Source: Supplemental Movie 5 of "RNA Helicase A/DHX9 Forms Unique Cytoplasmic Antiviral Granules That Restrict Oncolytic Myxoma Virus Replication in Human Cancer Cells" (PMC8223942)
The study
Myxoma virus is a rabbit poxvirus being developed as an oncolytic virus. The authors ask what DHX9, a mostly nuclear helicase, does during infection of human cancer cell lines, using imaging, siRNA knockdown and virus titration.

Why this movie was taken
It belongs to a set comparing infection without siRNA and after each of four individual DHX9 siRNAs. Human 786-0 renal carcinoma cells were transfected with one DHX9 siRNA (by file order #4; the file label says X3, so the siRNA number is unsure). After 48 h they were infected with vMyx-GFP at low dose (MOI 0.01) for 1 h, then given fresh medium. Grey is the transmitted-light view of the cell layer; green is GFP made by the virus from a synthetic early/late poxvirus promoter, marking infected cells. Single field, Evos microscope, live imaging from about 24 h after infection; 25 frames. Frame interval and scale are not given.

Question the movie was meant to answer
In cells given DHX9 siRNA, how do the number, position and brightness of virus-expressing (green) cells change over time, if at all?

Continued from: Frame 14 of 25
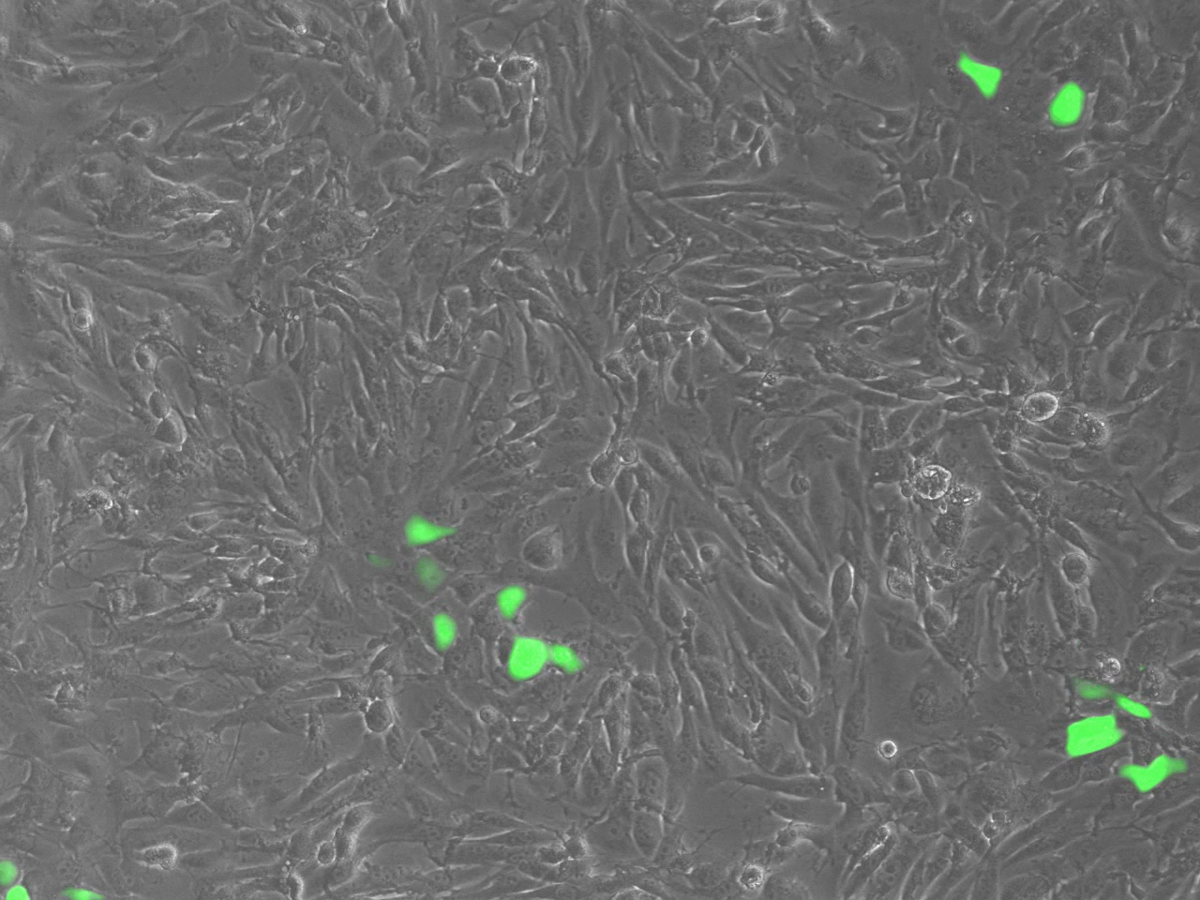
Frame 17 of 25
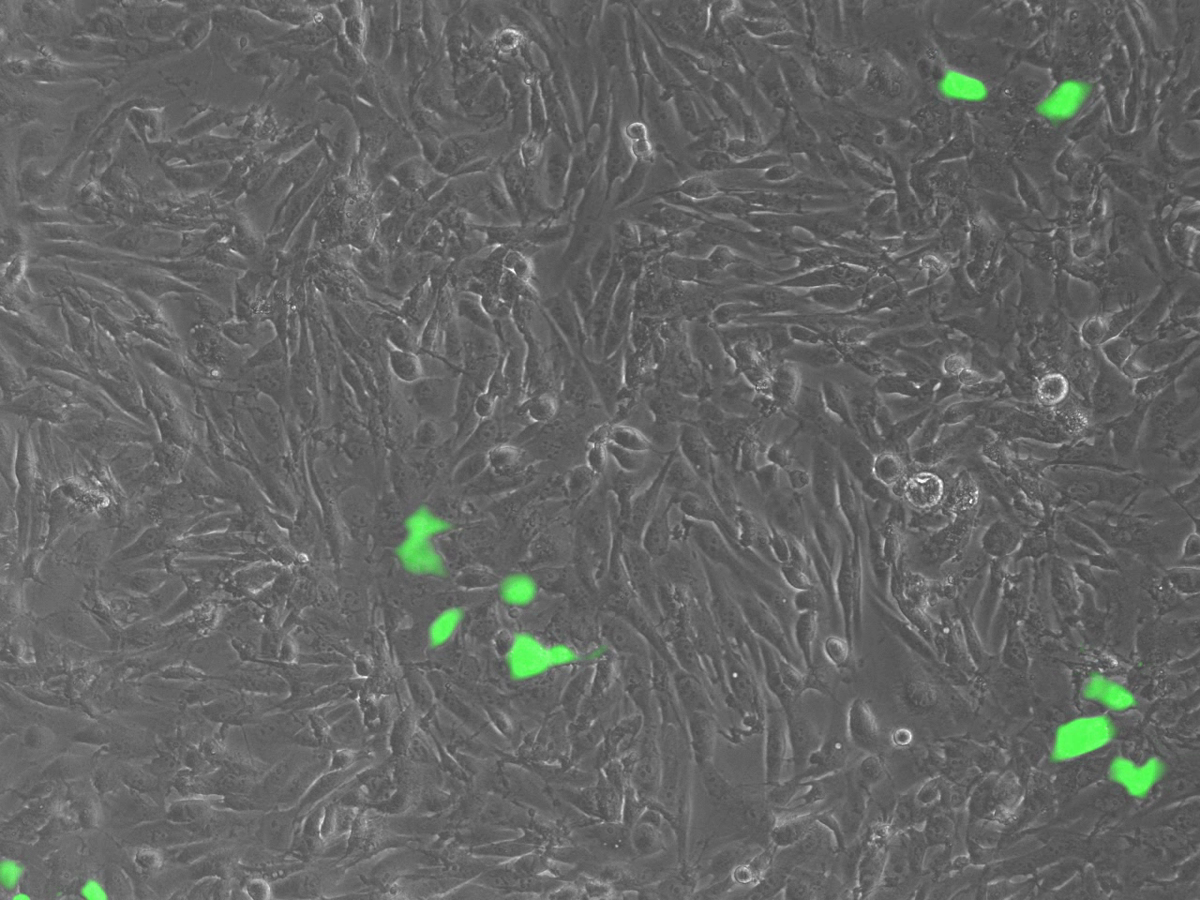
Viral expression is now mostly intensifying in cells already infected rather than reaching many new ones. Beside the elongated cell in the central group, the two dim patches join and then brighten strongly, so they were one newly infected cell, and it comes to touch the elongated cell. At lower right, the dim patch becomes continuous with the narrow infected cell, whose body follows it, broadens and compacts between the bright cell and the dying one, leaving nothing positive behind. This cell therefore migrated several tens of per cent of its neighbours' width to a new place rather than infecting another, although overlapping cells remain possible. A faint streak beyond the central bright pair could be a process or a cell starting expression. The upper-right pair keeps changing shape but still has no positive neighbour.

The granular cell above the lower-right focus collapses into debris. The few tiny GFP specks around it were already there before it died, so they are probably fragments from infected cells and not its own viral expression.

Uninfected cells still proliferate: left of the lower-right focus, one resolves into a round doublet that then flattens, most likely a completed division. No strongly infected cell has visibly lysed.

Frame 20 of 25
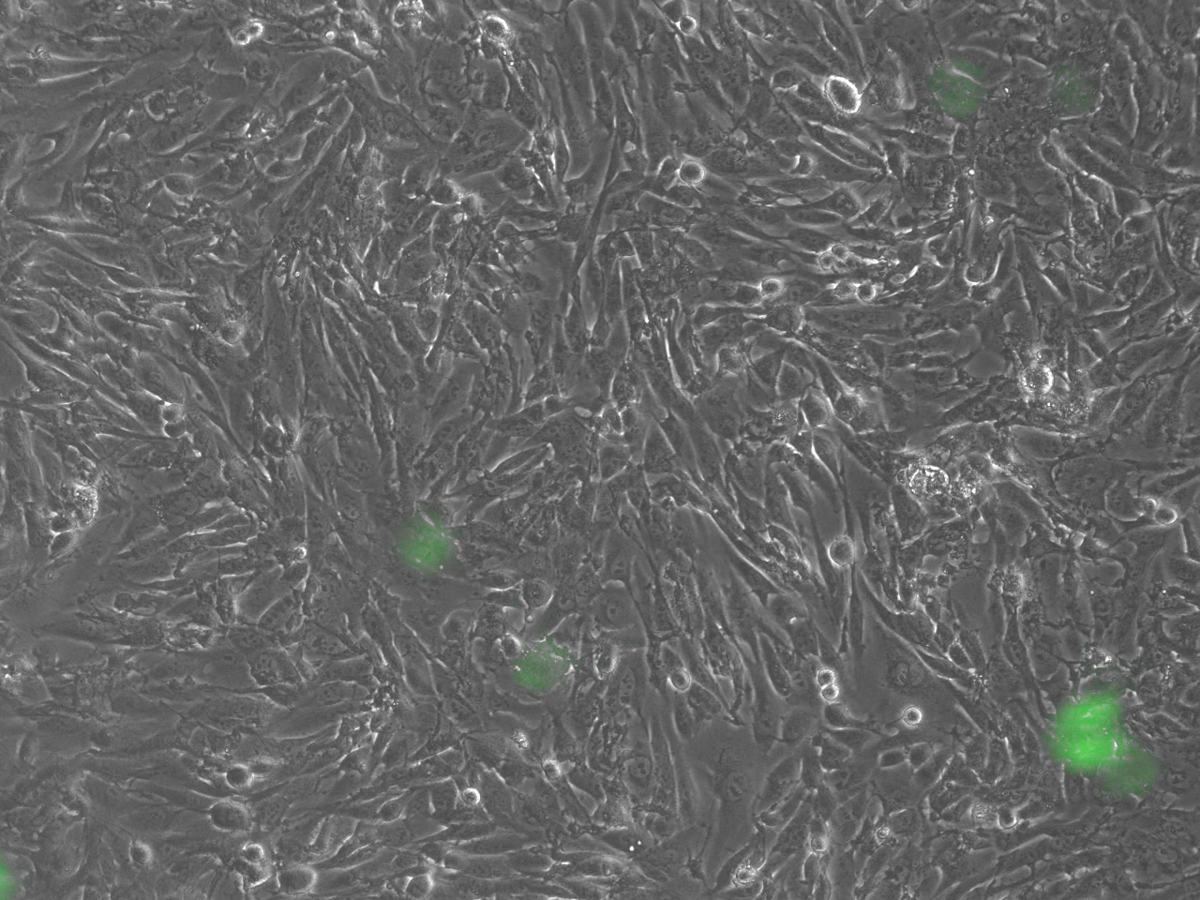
Viral protein is still accumulating in the existing foci, but the infection gains no clearly new cell. Before fluorescence focus is lost, the main change is movement: the small cell joined to the central bright cell stretches away through a thin bridge, then separates as a body with a tapering GFP-positive process. The faint streak I left open was therefore probably this cell's leading process. Such migration could carry virus a short way, though no new recipient appears. At lower left, one strongly positive cell slips out across the edge of the field, so the smaller count there means movement, not clearance. The formerly round cell in the central group again gains corners, so infected cells can still reshape. The upper-right pair still lacks a positive neighbour.

The final dimming is most likely defocus again, as all foci blur together while the layer stays sharp; the weaker cells are hidden, not cleared.

Beyond the central group, a GFP-negative cell rounds, becomes a doublet and flattens, probably a completed division. The layer around the foci remains intact, so local infection has not yet produced visible lysis.

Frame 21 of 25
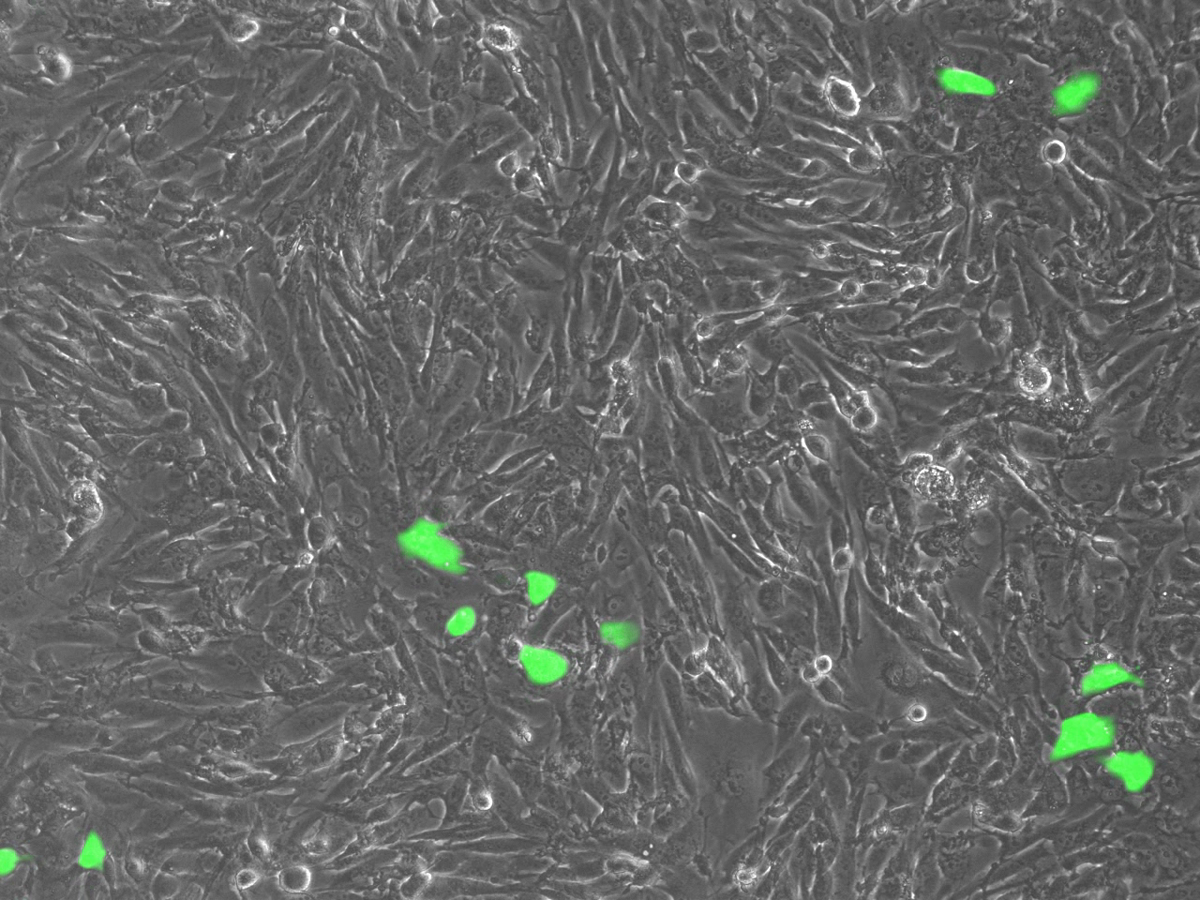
The infection was hidden, not cleared: with fluorescence back in focus, every group is again strongly GFP-positive, including weaker cells undetectable a moment ago. About thirteen positive cells are distinguishable, counting the two touching cells of the central group separately. That is roughly twice the six first resolved, and one more has left the field, yet all lie in the same four neighbourhoods. That fits slow, local spread, with viral protein accumulating in each cell. The dimmest cell of the central group probably either began expression later or lies partly out of focus. A barely perceptible trace between the touching pair and the small upper cell there is too weak to count.

The other central infected cells are now compact and separated by GFP-negative cells, so movement may be dispersing the group, or some neighbours may have escaped productive infection. The upper-right pair still has no positive neighbour. The surrounding layer remains continuous, while a newly rounded GFP-negative cell below that pair may be dividing or loosening. No infected cell has visibly lysed.

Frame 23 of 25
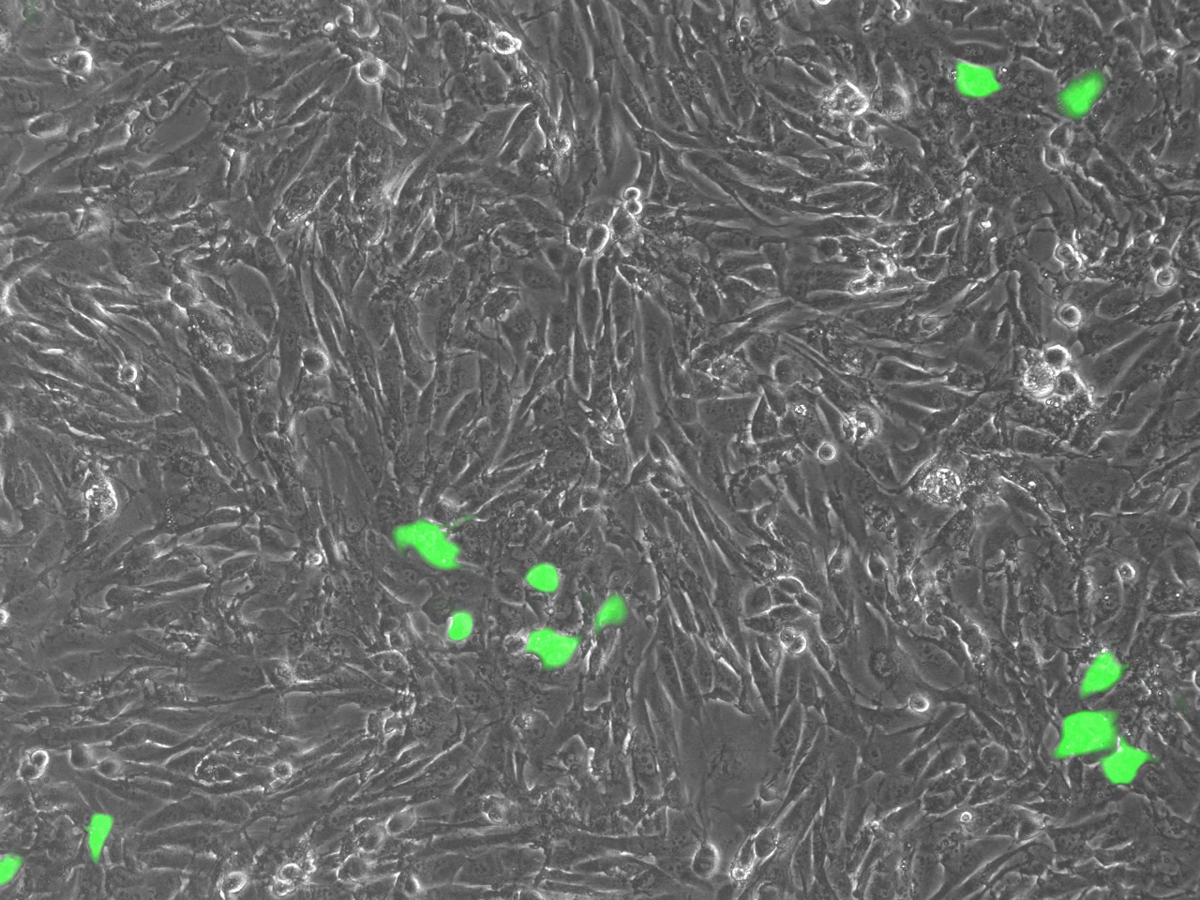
The virus may be starting expression in new cells, though none is yet sure. A very faint patch appears a short gap from the lower-right focus, near the field edge, and gains slightly in the next frame. By then barely visible traces also lie beside the dimmest and the small compact cells of the central group. The same thirteen established GFP-positive cells persist in their four neighbourhoods, all strongly expressing except the dimmest central cell, which stays weaker. A thin faint streak also extends from the touching pair in the central group and is probably a process of that pair.

Infected cells keep remodelling. The dimmest central cell elongates, touches the bright cell beside it through a thin tip, then parts slightly, while that bright cell flattens into a crescent and broadens again. At lower right, one cell draws in its tail as another extends points. This reversible shape change argues against terminal cytopathic rounding.

Uninfected cells still turn over: the round cell below the upper-right pair becomes a doublet that then flattens, supporting division. A nearby large rounded cell blebs and turns granular, probably dying without detectable viral expression.

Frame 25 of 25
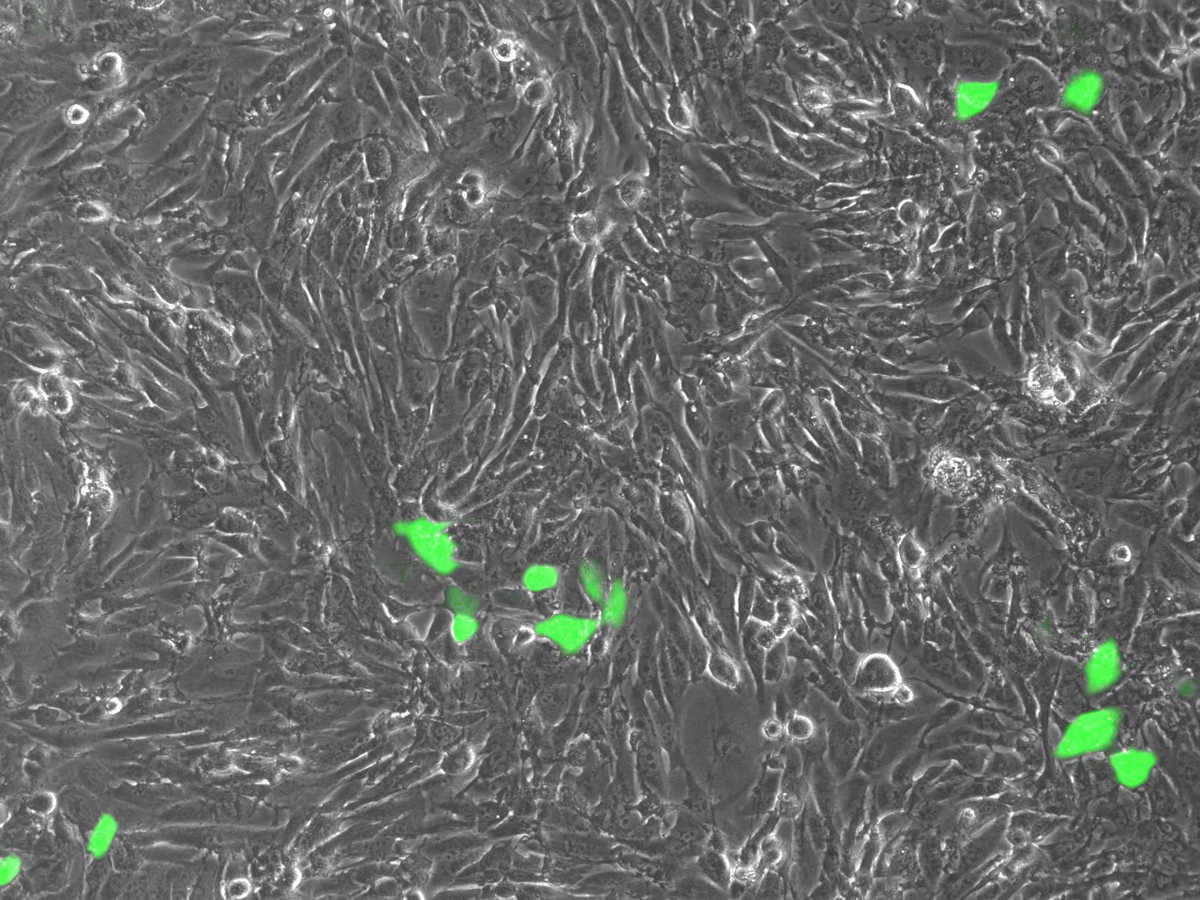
The virus is now probably expressing in another round of cells, so the recent plateau was a pause rather than an end to spread. In the central group, GFP appears clearly beside the dimmest infected cell and beside the small compact one, and both patches brighten in successive frames while the established cells stay strongly positive. Near the lower-right focus, the faint patch already seen at the field edge brightens and a second weak one emerges on the other side. This gradual rise fits early viral expression after local transfer of progeny better than division of an infected cell, which should give daughters of similar brightness. The thirteen established cells thus gain perhaps four neighbours. Still weaker traces beside the touching central pair and above one upper-right cell show only at the very end, so the upper-right pair still gains none for certain. The streak from the touching pair fades, so it was probably a process.

No infected cell visibly lyses, and the GFP-negative layer stays continuous as a large cell rounds and blebs. Infection in these siRNA-treated cells remains local and slow, and DHX9's effect can be judged only against the no-siRNA movie.

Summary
Myxoma virus replicates in the cytoplasm: cores express early genes, genome replication permits late ones, and progeny can pass to neighbours. GFP reports viral expression but not which phase a cell has reached. From about 24 h after infection (interval unknown, so times are frames), the virus occupies three foci at frame 1. By frames 3–4, sharper focus resolves six positive cells, three bright and three dim. Through frames 7–14 the dim cells brighten and new positive cells appear, mostly beside existing ones, plus a lower-left group at the field edge, giving about fourteen. Around frames 19–21 one of these leaves across the edge, and thirteen persist while expression strengthens and infected cells move and change shape. From frame 22 faint patches appear, and by frames 24–25 about four are brightening, suggesting another round. This pattern fits short-range transfer of progeny, though slow starters from the inoculum remain possible. No infected cell visibly lyses, and uninfected cells keep moving and probably dividing. Dimming at frames 5 and 20 is defocus, not clearance.

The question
In these siRNA-treated cells, GFP-positive cells increase from six resolved (frame 4) to about fourteen (frame 14), thirteen in view at frame 21, then perhaps seventeen (frame 25). Frame 1 is too blurred for a reliable starting count. Between frames 4 and 25 the GFP-positive area grows about 2.5-fold. Positive cells stay in four neighbourhoods, with the central group gaining most and the upper-right pair gaining none for certain after frame 4. Individual cells brighten over several frames (4–7, 7–11, 14–17, 22–25), but focus changes and saturation prevent measuring how much.

The companion movies give only a rough comparison. In the no-siRNA field, which shows about as many distinct time points and similar cell movement between them, one positive cell becomes six bright ones with several faint neighbours. Its final GFP area is about half that here, but its fold increase, about sevenfold, is larger. The other three siRNA fields start with more GFP and end with about two to seven times the area reached here. More positive cells are therefore present from the start in every siRNA field, which agrees with earlier work in 786-0 cells where DHX9 knockdown enlarged foci and raised titre (PMC5691082). This field alone does not show faster spread: one field per condition, unequal starts and unseen knockdown leave DHX9's effect open.

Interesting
1. The upper-right pair stays strongly GFP-positive, yet no clear positive neighbour appears through frame 25, apart from a trace at the very end too weak to count. Infection there may stall before progeny form, or neighbours may resist, perhaps through uneven knockdown. The observation is fairly sure, the cause unknown. A late-only reporter, viral DNA staining and DHX9 immunostaining of the same field could separate these.

2. Strongly infected cells round, regain corners, extend processes and migrate (frames 7–23). They may keep working adhesions long into viral expression, and migration may carry virus to new neighbours; the related vaccinia virus is known to induce cell migration (PMC10249495). I am confident of the reversibility, unsure of the benefit. Tracking matched uninfected cells and blocking motility while counting new positives would test it.

3. New positives cluster in frames 7–14 and 22–25, separated by a plateau, perhaps reflecting successive replication cycles. Confidence is low: few cells, variable focus. The no-siRNA field also has a slow stretch, but the busier siRNA fields do not clearly pause. Many fields with autofocus would show whether the pulses recur, and adding a DNA replication inhibitor after the first foci appear should abolish the second if it needs new progeny.

